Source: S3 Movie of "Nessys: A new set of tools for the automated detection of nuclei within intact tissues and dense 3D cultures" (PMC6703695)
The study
The authors build software that finds individual nuclei in crowded 3D images from a nuclear envelope signal, make a live nuclear envelope reporter, and test both on embryos and on cultured pluripotent cells.

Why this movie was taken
It is the live-imaging test of the tools. Mouse embryonic stem cells carrying two reporters were put into neural differentiation medium and replated for imaging at day 2. Green is NE-mKate2, a red fluorescent protein tethered at the nuclear envelope and made by all the cells; red is Sox1-GFP, a reporter of neural progenitor identity. White dots mark current positions of detected cells and the thin lines are their tracks. Confocal, 20x objective, 25 z planes every 6 min, about 220 time points; 1 s of movie is 38 min. Voxels 0.4 × 0.4 × 0.57 µm. The file opens with a title card; no clock or scale bar is visible in the frames supplied. Whether the view is one z plane or a projection is not stated for certain.

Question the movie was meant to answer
Can individual cells in a tight cluster be followed over time, and how do their positions, neighbours, divisions, survival and Sox1 signal behave?

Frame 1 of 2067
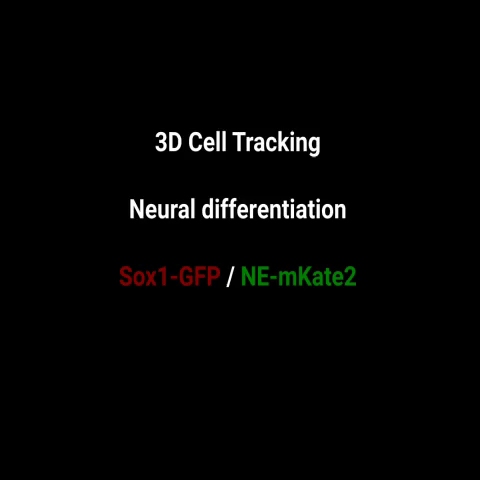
Mouse embryonic stem cells leaving pluripotency are the system here. In neural differentiation medium, such cells are known to lose self-renewal signalling, pass through an epiblast-like state and, over several days, become neuroepithelial progenitors that switch on the transcription factor Sox1, one of the earliest markers of neural commitment. They do so asynchronously, so a cluster at around day 2 probably mixes uncommitted cells with cells starting to activate the gene. Sox1-GFP reports that activation, with a lag for GFP to be made and mature, and its stability means that signal can outlast transcription. NE-mKate2 marks the nuclear envelope of every cell, whatever its fate, so it outlines each nucleus even where neighbours press together. Because the envelope breaks down in mitosis and reforms around each daughter's chromosomes, the same marker should reveal divisions, while nuclear shrinkage or fragmentation would suggest death.

Sampling every 6 minutes for about 22 hours should show whether cells keep their neighbours, how they move and divide, and whether Sox1 signal rises within individual cells or spreads through daughters. The opening frame is only a title card naming the two reporters; no cells are visible, so it says nothing yet about the culture's starting Sox1 state, density or health.

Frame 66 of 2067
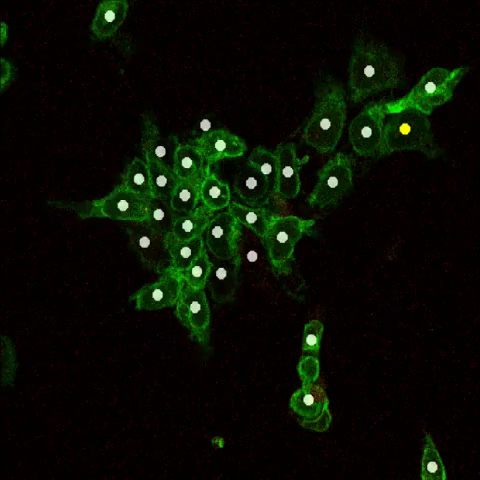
The culture starts as a small adherent colony that is mostly, perhaps entirely, Sox1-negative. No cell has clear Sox1-GFP above the grainy background, and the few faint patches between cells do not fill any cell body. The cells are therefore probably still before neural commitment, or have begun transcription too recently for GFP to build up, which weakens my earlier guess that some were already visibly activating the gene.

About twenty nuclei sit tightly packed. Cells at the colony edge and the looser group beside it are spread and extend tapered protrusions, suggesting grip on the substrate and potential to migrate. A separate short chain of cells is rounder and perhaps less spread.

One correction: NE-mKate2 does not mark only the envelope. It also fills the cytoplasm around the nuclei, probably because the envelope is continuous with the endoplasmic reticulum. Some nuclei are much dimmer, reflecting lower expression or a different depth. Movement and division cannot yet be judged.

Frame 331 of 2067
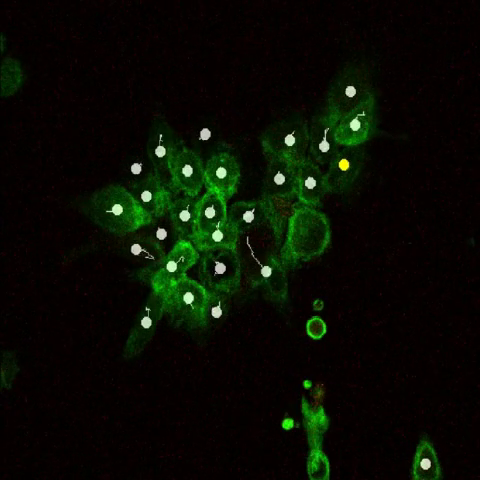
Over roughly three hours the colony gathers in cells that began apart from it. The looser group pulls inward: the cell marked in yellow moves steadily toward the colony, and the elongated outermost cell holds its place, then retracts its long process and rounds up against its neighbours. This probably reflects crawling combined with tension through cell contacts, perhaps cadherin-based. Central cells mostly shuffle locally and keep nearby neighbours.

The separate chain does worse. One cell stretches toward the colony on a thin tether; soon afterward a small, bright ring and beads lie along that line and hardly move, suggesting that it detached and died. A survivor elongates and crawls the other way.

Beside the central cluster, a large cell has rounded, its nuclear rim has faded and its tracking mark is gone. It may be entering mitosis, though no daughters are visible and softer focus could contribute.

Sox1-GFP has not risen in any cell; the faint patches look like debris or autofluorescence.

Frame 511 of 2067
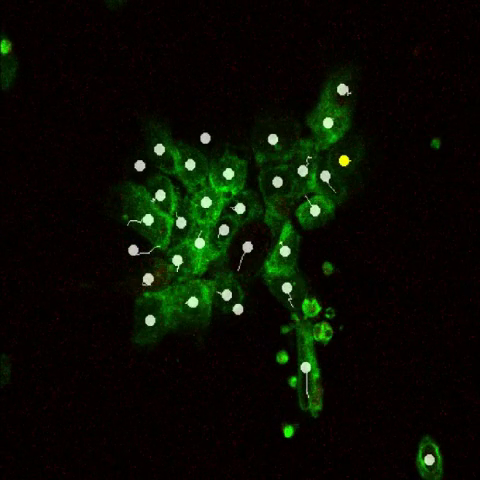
Two cells appear to divide within the cluster over about two hours, so differentiation has not stopped the cells cycling. In the central cell with a dark, round interior, one tracked nucleus gives way within about 20 minutes to two separated ones, opening a temporary gap that neighbours soon fill. The large cell I suspected of entering mitosis keeps a single tracked nucleus for nearly another hour, so I called it too early. It then elongates and is replaced by two smaller, adjacent cells, probably its daughters.

The colony also gains an outside cell: a chain survivor slides toward it, rounds briefly, then stretches out again while a colony-edge cell extends to meet it. The dead remnants in its path, long immobile, are displaced and join beads around its tip, though some beads may be blebs it shed itself. The long-tailed edge cell spreads flat against its neighbour.

Sox1-GFP remains essentially absent. A faint patch over one left-edge cell could be early reporter or autofluorescence.

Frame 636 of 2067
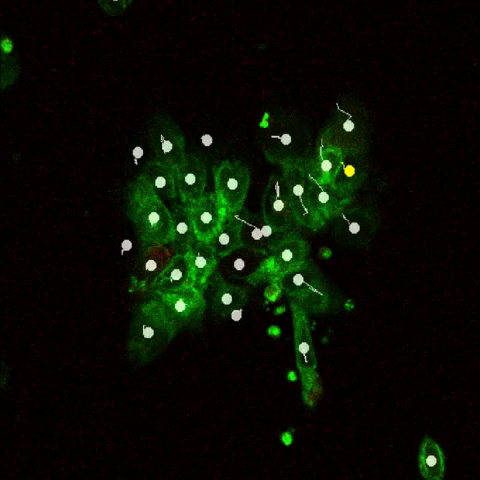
A weakly expressing cell in the colony's centre probably divides, so cycling continues alongside rearrangement. It is large and rounded until one tracked nucleus is replaced, within about 13 minutes, by two that move apart. Its nuclear envelope is too dim to show breakdown. A neighbour's track then jumps beside the upper daughter, which could be a cell slipping into the space or a swapped identity.

The colony's right flank compacts. The two protruding cells draw toward its body, slowly and then faster over the last half hour, probably pulled by contractile tension through cell contacts. The rounded cell below flattens into its neighbours without dividing, while an adjacent dim cell slips to the margin. The recruited chain cell stays stretched, and the colony cell it touches spreads sideways around its tip.

The left-edge Sox1-GFP patch persists and strengthens over the final half hour, so it may be the first Sox1-positive cell. Its graininess and nearby fragments mean autofluorescence from a stressed cell remains possible.

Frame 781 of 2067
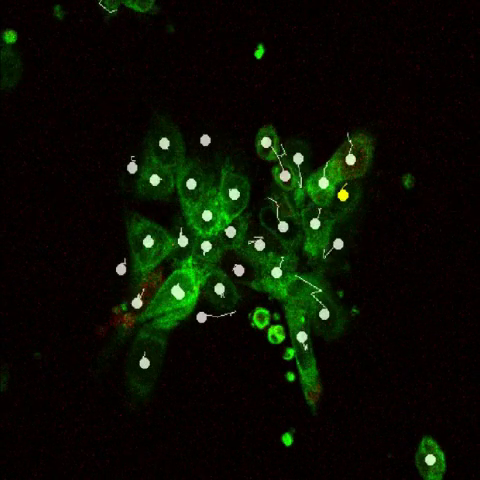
The clearest event is a division on the colony's right flank. A weakly expressing upper cell spread thin against its neighbours rounds up with a sharp outline, then within about 15 minutes gives way to two small cells whose tracks share one origin. They are still rounded, as daughters would be before respreading.

Elsewhere, cells pull into longer shapes and gaps open along the left side, so contacts are probably under tension as edge cells spread outward. Two lower-left tracks converge on one elongated cell, meaning either stacked nuclei or duplicate detection. The earlier paired central tracks likewise collapse to one, favouring swapped identity over a cell slipping in.

The Sox1-GFP patch shifts outward with its cell and draws out toward the colony edge, which favours a cell-associated signal, though nearby grainy fragments still allow autofluorescence. Faint signal also appears in the far upper-right cell, possibly another early Sox1 activator. Ring-like bodies beside the recruited chain cell look larger and hollow, perhaps swelling dead remnants.

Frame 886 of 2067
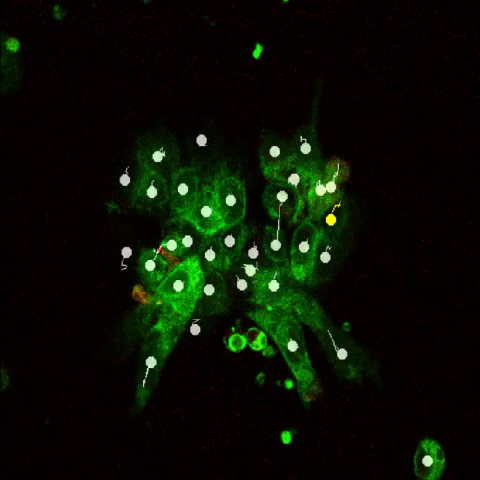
The colony keeps proliferating, with three probable divisions in about an hour. In the right-centre, a weakly expressing cell swells and rounds around its dark interior, then within roughly 11 minutes gives way to two separated nuclei, each soon enclosed by a faint rim, consistent with envelope reformation. Late on, the triangular left-edge cell rounds and its track splits in two. The upper-right Sox1 candidate rounds as well: it becomes nearly spherical, with reporter-bearing membrane and grainy Sox1-channel signal around a dark centre, holds that shape for about 15 to 20 minutes, then begins to part into two bodies that both carry the signal. Mitosis in a living cell fits this better than stress or debris, and favours weak Sox1 activation.

Adhesion and protrusion are being remodelled too: an upper-right cell sends out a long, thin process, while a lower-right cell stretches away from the colony, probably probing or gripping substrate. The previous right-flank daughters flatten back among their neighbours.

The left-edge cell loses its tracked nucleus, then condenses into a narrow streak and a compact body, so it is probably dying. Its signal built up while the nucleus was still tracked, so a Sox1-positive cell that died and autofluorescence both remain possible.

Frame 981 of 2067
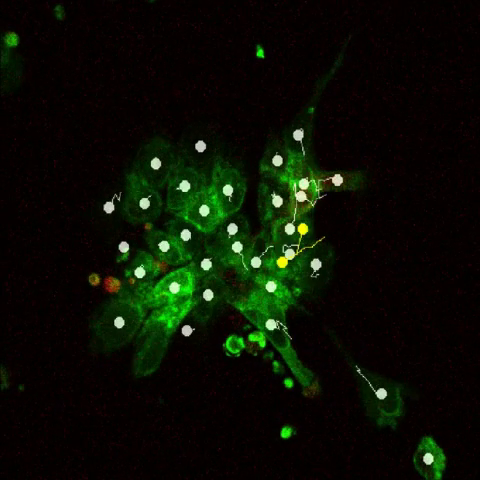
The colony loosens at one edge while staying compact inside. The lower-right cell breaks away over about an hour: its body advances outward and a thin trailing process stays pointed at the colony, as in a crawling cell whose rear contacts give way last. An upper-right cell also regrows and lengthens its process.

The upper-right Sox1 candidate appears to complete its division. Two small round bodies sit in contact early on, both with grainy signal, and within about 20 minutes more both show a rim, as daughters do when they rebuild their envelopes. One then respreads and extends outward carrying the signal, so the daughters probably share GFP inherited from one mother; the tracker marks them only intermittently, so this rests on the cells rather than the track.

The weakly expressing yellow-marked cell creeps along the right flank, shifts inward in about 10 minutes, then splits into two tracks. Division is likely, but neighbouring tracks jump too, so swapped identity remains possible. The lower-left branch is probably a false division: the bright "parent" keeps an intact nuclear rim, while its "daughter" is a dim cell already present there. The left-edge signal breaks into round bodies outside the colony, supporting dying-cell debris.

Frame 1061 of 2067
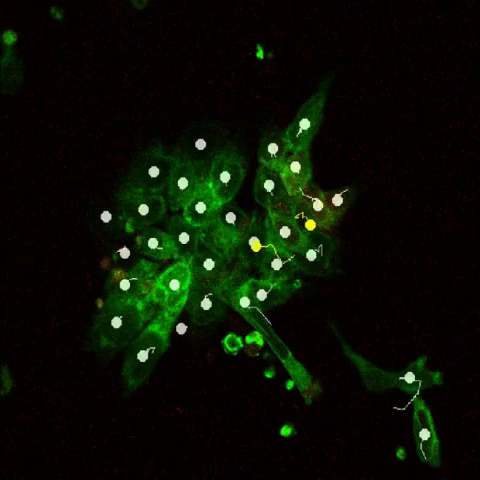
The cell that broke away now meets the rounded survivor beyond it, and they stay in contact to the end of the interval. They touch about halfway through this roughly 50-minute span, as both close the gap; the survivor then lengthens into a spindle with a clear nuclear rim, while the emigrant puts out new short protrusions and keeps its trailing process aimed at the colony. Adhesion on contact probably reorganised both cells' polarity and traction.

At the upper right, the long process shortens late while its cell body moves outward, as when a cell pulls forward along an anchored extension. The extended Sox1 candidate withdraws its outward arm within about 20 minutes and broadens against the flank. Sox1-GFP there brightens by about half and spans it and a neighbour, while NE-mKate2 does not brighten and the rest of the colony stays at background. That favours reporter build-up over autofluorescence, although part of the gain comes in one step as the cells shift. The two may be the recent daughters, but this is unproven.

The yellow-marked division looks less secure: one branch repeatedly vanishes, then overlaps a neighbour's mark, suggesting a tracking error.

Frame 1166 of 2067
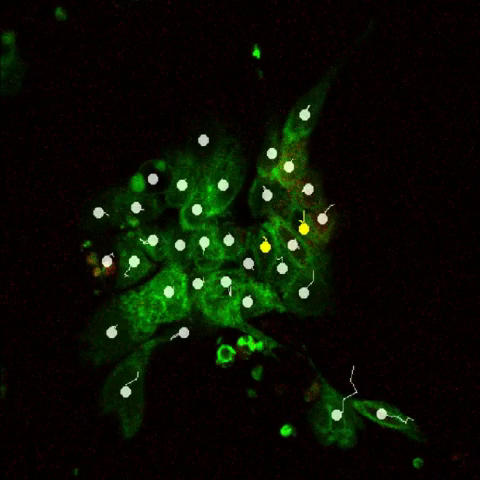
Traction and contact tension are reshaping the colony edge. The recruited chain cell finishes joining: its body already lies among colony cells, and over about an hour its long rear process thins, then retracts most of its length within the last 10 minutes or so, leaving debris where its tip had been. That fits gradual loading followed by adhesion failure. The emigrant and its partner reverse toward the colony; the emigrant leads along its former trailing process, and the spindle cell swings around while staying in contact, probably through coupled traction. In contrast, the lower-left cell pulls outward and its connection stretches into a narrow neck, while the bright cell beside it flattens. The upper-right process regrows beyond its earlier length.

In the upper left, bright bodies appear late around a round cell with a dark interior. Blebbing or stress is possible, as is mitotic rounding. The right-flank cells keep a weak, grainy Sox1-GFP that brightens only by about a tenth but spreads over a wider area, as expected if GFP is accumulating slowly in several cells. The disputed yellow branch now stays separate and at one point sits inside a distinct nuclear rim, supporting a real cell but not its parentage.

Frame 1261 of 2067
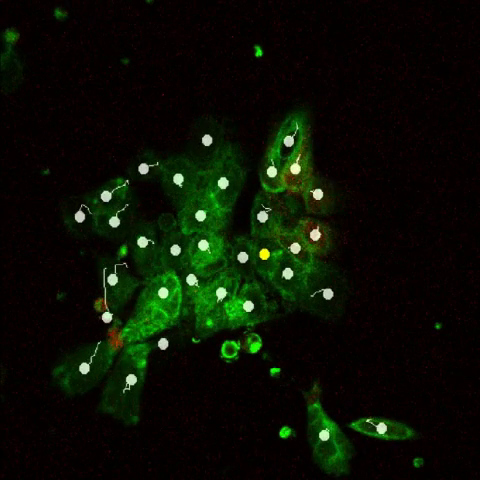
Cells around the colony are losing or withdrawing their outermost attachments while division continues. In the upper left, the round cell flanked by bright bodies is replaced within about 10 minutes by two tracks sharing an origin. Both persist and move apart, favouring mitotic rounding over lethal stress, although no envelope breakdown is seen. The upper-right cell gradually withdraws its long process over the last 40 minutes or so and contracts toward the colony, its nuclear rim becoming distinct. The lower-left cell keeps crawling outward, opening a cleft beside its bright neighbour.

The emigrant retreats from the colony again, shortening its trailing process, and late on a gap opens between it and the spindle cell. I called that contact lasting, but it looks transient.

On the left, a Sox1-channel-bright body slides down the flank and becomes a ragged patch wedged between cells; the tracker briefly follows it, probably mistaking dying-cell debris for a nucleus. On the right flank, signal is clearer in one rounded, living cell, modestly strengthening the case for Sox1 activation, though rounding could concentrate it.

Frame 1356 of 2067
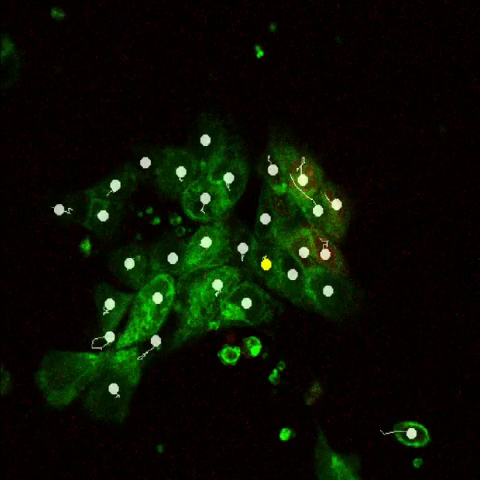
The colony's right flank draws together while its outliers leave. The upper-right cell completes its withdrawal in about an hour: its nuclear rim narrows and blurs, then its track slides down the flank among its neighbours, probably through contraction and cell-cell adhesion. Grainy Sox1-GFP now fills rounded areas in several adjacent right-flank cells and looks modestly stronger, which further favours weak Sox1 activation over debris, although crowding could contribute.

The emigrant reverses outward again. Its rear process thins to a tether, then parts, leaving a grainy remnant as the body leaves the field. The spindle cell backs away and shortens into an oval with a sharp nuclear rim, so their contact was transient.

At the lower left, the outward-crawling cell fans out and closes the cleft with its neighbour; the ragged Sox1-channel patch there moves out and vanishes, so it was loose debris. Beads gather in a widening gap on the left, possibly blebs or death fragments, though no dying cell is visible. The second yellow branch reappears, then is lost again, leaving its parentage unresolved.

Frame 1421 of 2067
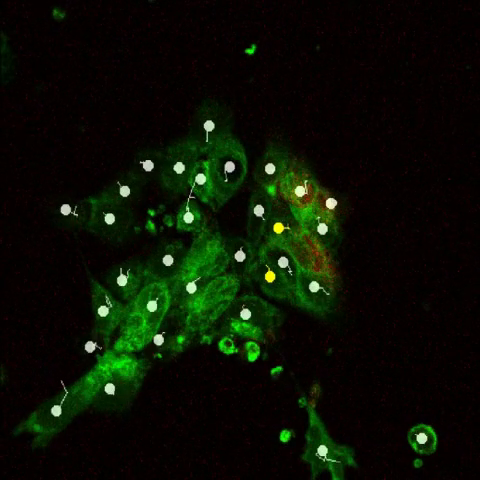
Proliferation continues, with one of the clearer divisions so far. In the upper centre, a cell swells into a rounded cell with a sharp reporter-rich ring around a dark interior. It holds that shape for at least 7 minutes, then within about 7 minutes more gives way to two tracks sharing an origin. This fits mitotic rounding, with reporter-bearing membranes excluded from the chromosome and spindle region. The lower daughter is round at first, then becomes smaller and angular, perhaps starting to respread. A neighbour above now has a similar dark, round interior and may be next.

The outward-crawling lower-left cell turns from a fan into a long, forked extension, probably concentrating protrusion along one axis. The emigrant crawls back into view with several branched protrusions, so its departure was not final. Its former partner rounds further, either preparing to divide or losing adhesion.

Sox1-GFP strengthens on the right flank by roughly a fifth in 40 minutes and fills an elongated cell there, while the rest of the colony stays at background. This steady, local gain is what accumulating reporter would give, so Sox1 activation in these cells is now well supported. The second yellow branch persists throughout most of the interval, but its parentage stays unproven.

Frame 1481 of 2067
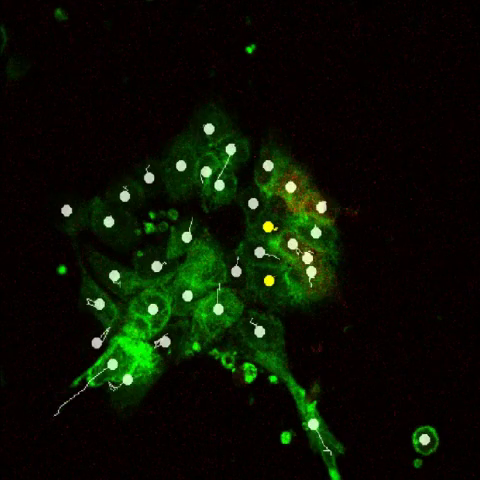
The colony loses one protrusion and gains a bridge to an outlier, while the division I suspected in the upper centre goes ahead. The rounded cell with the dark interior holds its shape, then within about 6 minutes gives way to two tracks sharing an origin. The daughters stay side by side, and faint rims now surround nuclei there, consistent with envelope reformation.

The forked lower-left cell stays stretched for some 25 minutes, then pulls its front and nucleus back against its neighbour within about 12. That speed suggests its front adhesions failed and stored contractile tension was released; the body probably brightens because it thickens as it shortens.

The emigrant lengthens into a spindle and meets a colony cell drawn out toward it, advancing fastest at the end, so traction through their contact may be hauling it in. Its former partner stays round with a sharp rim and has not divided, favouring weak adhesion.

Right-flank Sox1-GFP shifts with its cells without clearly rising. Paired tracks there come and go, so they do not establish a division.

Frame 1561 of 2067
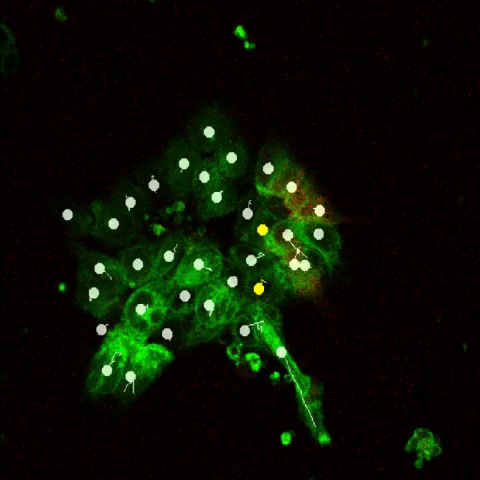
The outlier cells meet opposite fates over about 50 minutes. The isolated round cell probably dies: after keeping its sharp rim for most of the interval, within about 9 minutes it breaks into a grainy cluster of lobes, as in apoptotic blebbing, and the tracker loses its nucleus. I read its roundness as weak adhesion, but it may have been failing already; lost contact and anchorage could have contributed.

The emigrant instead rejoins the colony. It shifts slightly at first, then its nucleus appears to slide rapidly along its own shaft in the last 25 minutes or so, and its brighter front pushes beside or over the dim edge cell, whose nucleus is displaced. Its rear remains stretched, so the front is probably pulling the nucleus forward before the rear adhesions release.

The retracted lower-left cell loses its remaining points and settles broadly beside its bright neighbour, as expected once tension has been released. The upper-centre daughters flatten among their neighbours. Right-flank Sox1-GFP gains little over these minutes, but it is now three to four times brighter than when it first appeared there, with no matching change elsewhere, so activation has been building slowly and stays local.

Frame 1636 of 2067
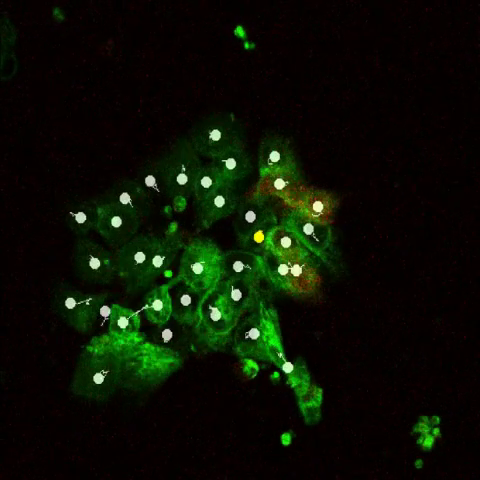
The lower-left-centre cell with the sharp nuclear rim divides, and this is the most complete mitosis so far. The rim is distinct at first, then disappears into grainy signal, probably as the envelope breaks down and its reporter disperses into the ER. Over the next 15 minutes or so, reporter-bearing membrane lines the cell's edge around a cleared interior, which probably holds the spindle and chromosomes. The cell lengthens, then within about 8 minutes becomes two small cells lying along that long axis, as expected if cell shape orients the spindle. One keeps a thin strand to a neighbour, probably a residual adhesion.

The isolated cell's remains separate into discrete round bodies, supporting apoptosis. The emigrant's rear shortens and thickens as tension eases, but its ring-like compartments could include the nucleus, so my claim that the nucleus slid forward is now less secure. The bright lower-left cells spread wider. A right-flank Sox1-GFP band extends inward without clearly rising.

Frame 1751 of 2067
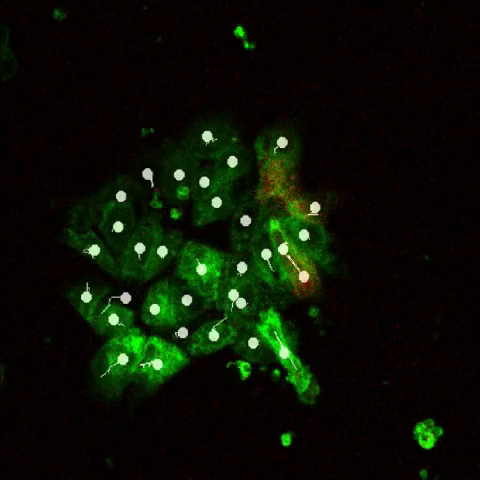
The earlier division runs to completion and a second one probably follows. The two lower-left-centre daughters stay round with sharp outlines for about 25 minutes, then broaden against their neighbours. The residual strand is gone, and they probably rebuild adhesions and cortical shape as they re-enter interphase. Nearby, the large lower-centre cell with the dark nucleus stays single for about as long. Within roughly 12 minutes more, a smaller wedge-shaped cell appears beside it, and two tracks with a shared origin move apart. No envelope breakdown is visible, so division is likely but not proven.

The bright lower-left cells draw inward and thicken, and their two bodies become distinct, consistent with contraction of their spread edges. The emigrant's rear also shortens while its body consolidates into a bright spindle, although its jumping track leaves nuclear movement uncertain. Clefts widen between left-side cells, perhaps as contacts yield.

Right-flank Sox1-GFP narrows with its elongated cells without clearly rising. The paired tracks there could be duplicate detections. The yellow-marked track is lost, so its fate is unknown.

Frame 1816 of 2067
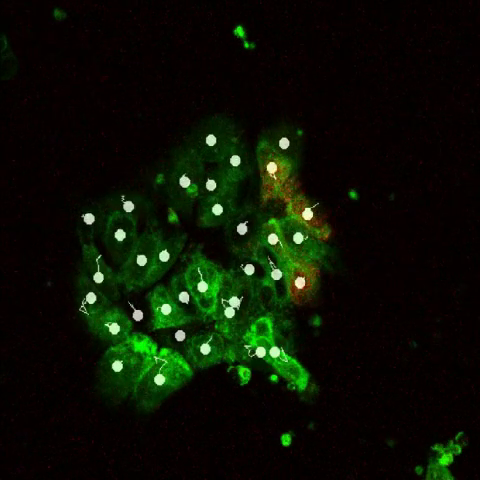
A cell that had been out of view appears to crawl in beside the isolated cell's remains. It first shows as a thin process at their base, then over the last 15 minutes or so a broader, grainy body follows and the round bodies are dragged and scattered along it. They probably stick to its surface; engulfment is possible but not shown.

The bright lower-left pair reverses its earlier contraction: both spread outward late, thinning at their free edges but staying joined along a bright seam, so adhesion is being rebuilt rather than lost.

The emigrant opens into rim-bounded compartments and beds its inner end into the colony. Two rims do not prove division, because its track merely converges with a neighbour's. Rims also sharpen together in the central and left cells, which suggests a focal shift.

Sox1-GFP now resolves into separate upper, middle and lower right-flank cells, and its total there grows by about a seventh, though the focal shift may add to that. The lower cell has rounded around its signal. Separate cells each filled with reporter support cell-by-cell Sox1 activation rather than one patch of debris.

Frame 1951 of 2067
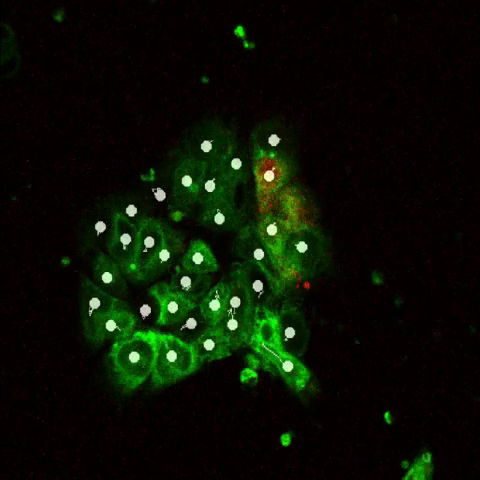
One of the right-flank Sox1-positive cells is probably lost while another becomes the clearest candidate yet for neural commitment. The lower cell stays rounded with a distinct rim for nearly half an hour, then within about 5 to 10 minutes turns ragged, loses its track and vanishes; about 30% of the flank's Sox1-GFP goes with it, and only small, intense specks remain. This suggests death or detachment, though it may have left focus, so its rounding was probably early failure. In contrast, the upper cell rounds, then stays single while Sox1-GFP concentrates in and around its rim-bounded nucleus, favouring real reporter expression over debris; whether transcription rose is unclear.

The brighter central cell probably divides: after about 45 minutes, two tracks separate from one origin, leaving a small triangular upper cell and a lower one, though no envelope breakdown is seen. Beside the emigrant, a dim nucleus with its own track becomes distinct, so the paired marks there were probably two neighbours. The bright lower-left pair contracts again into rounder bodies, still joined. The newcomer tapers as the clinging round bodies disperse, which argues against their wholesale engulfment.

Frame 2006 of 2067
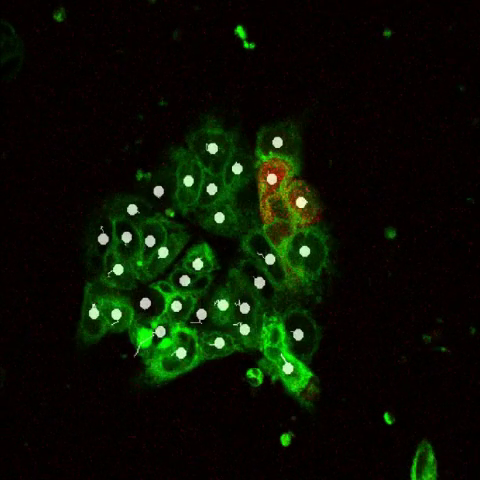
One cell of the bright lower-left pair appears to die, probably by apoptosis, in about 35 minutes. It first rounds up with its nuclear rim intact. Over the next 6 minutes or so the rim gives way to a lobed, vacuolated interior, and within a further 12 it collapses into compact, intensely bright bodies with no rim, which then persist. Two daughters would be larger and rebuild envelopes, so division is unlikely. Its recent contraction, which I treated as ordinary edge dynamics, may have been early failure. Its partner keeps a clear rim beside the fragments; whether it engulfs any is not visible. The track there continues, but now marks a spot beside them.

Sox1-GFP becomes clearer in several adjoining right-flank cells, strongest in the upper one and now filling rim-bounded cells beside and below it, which supports a local group moving into neural commitment. Much of the gain arrives in a single step of a few minutes as rims sharpen across the colony, so a focal shift exaggerates it; the slower build-up of the preceding hours is the better evidence for rising expression. The intense specks below disappear, fitting loose debris.

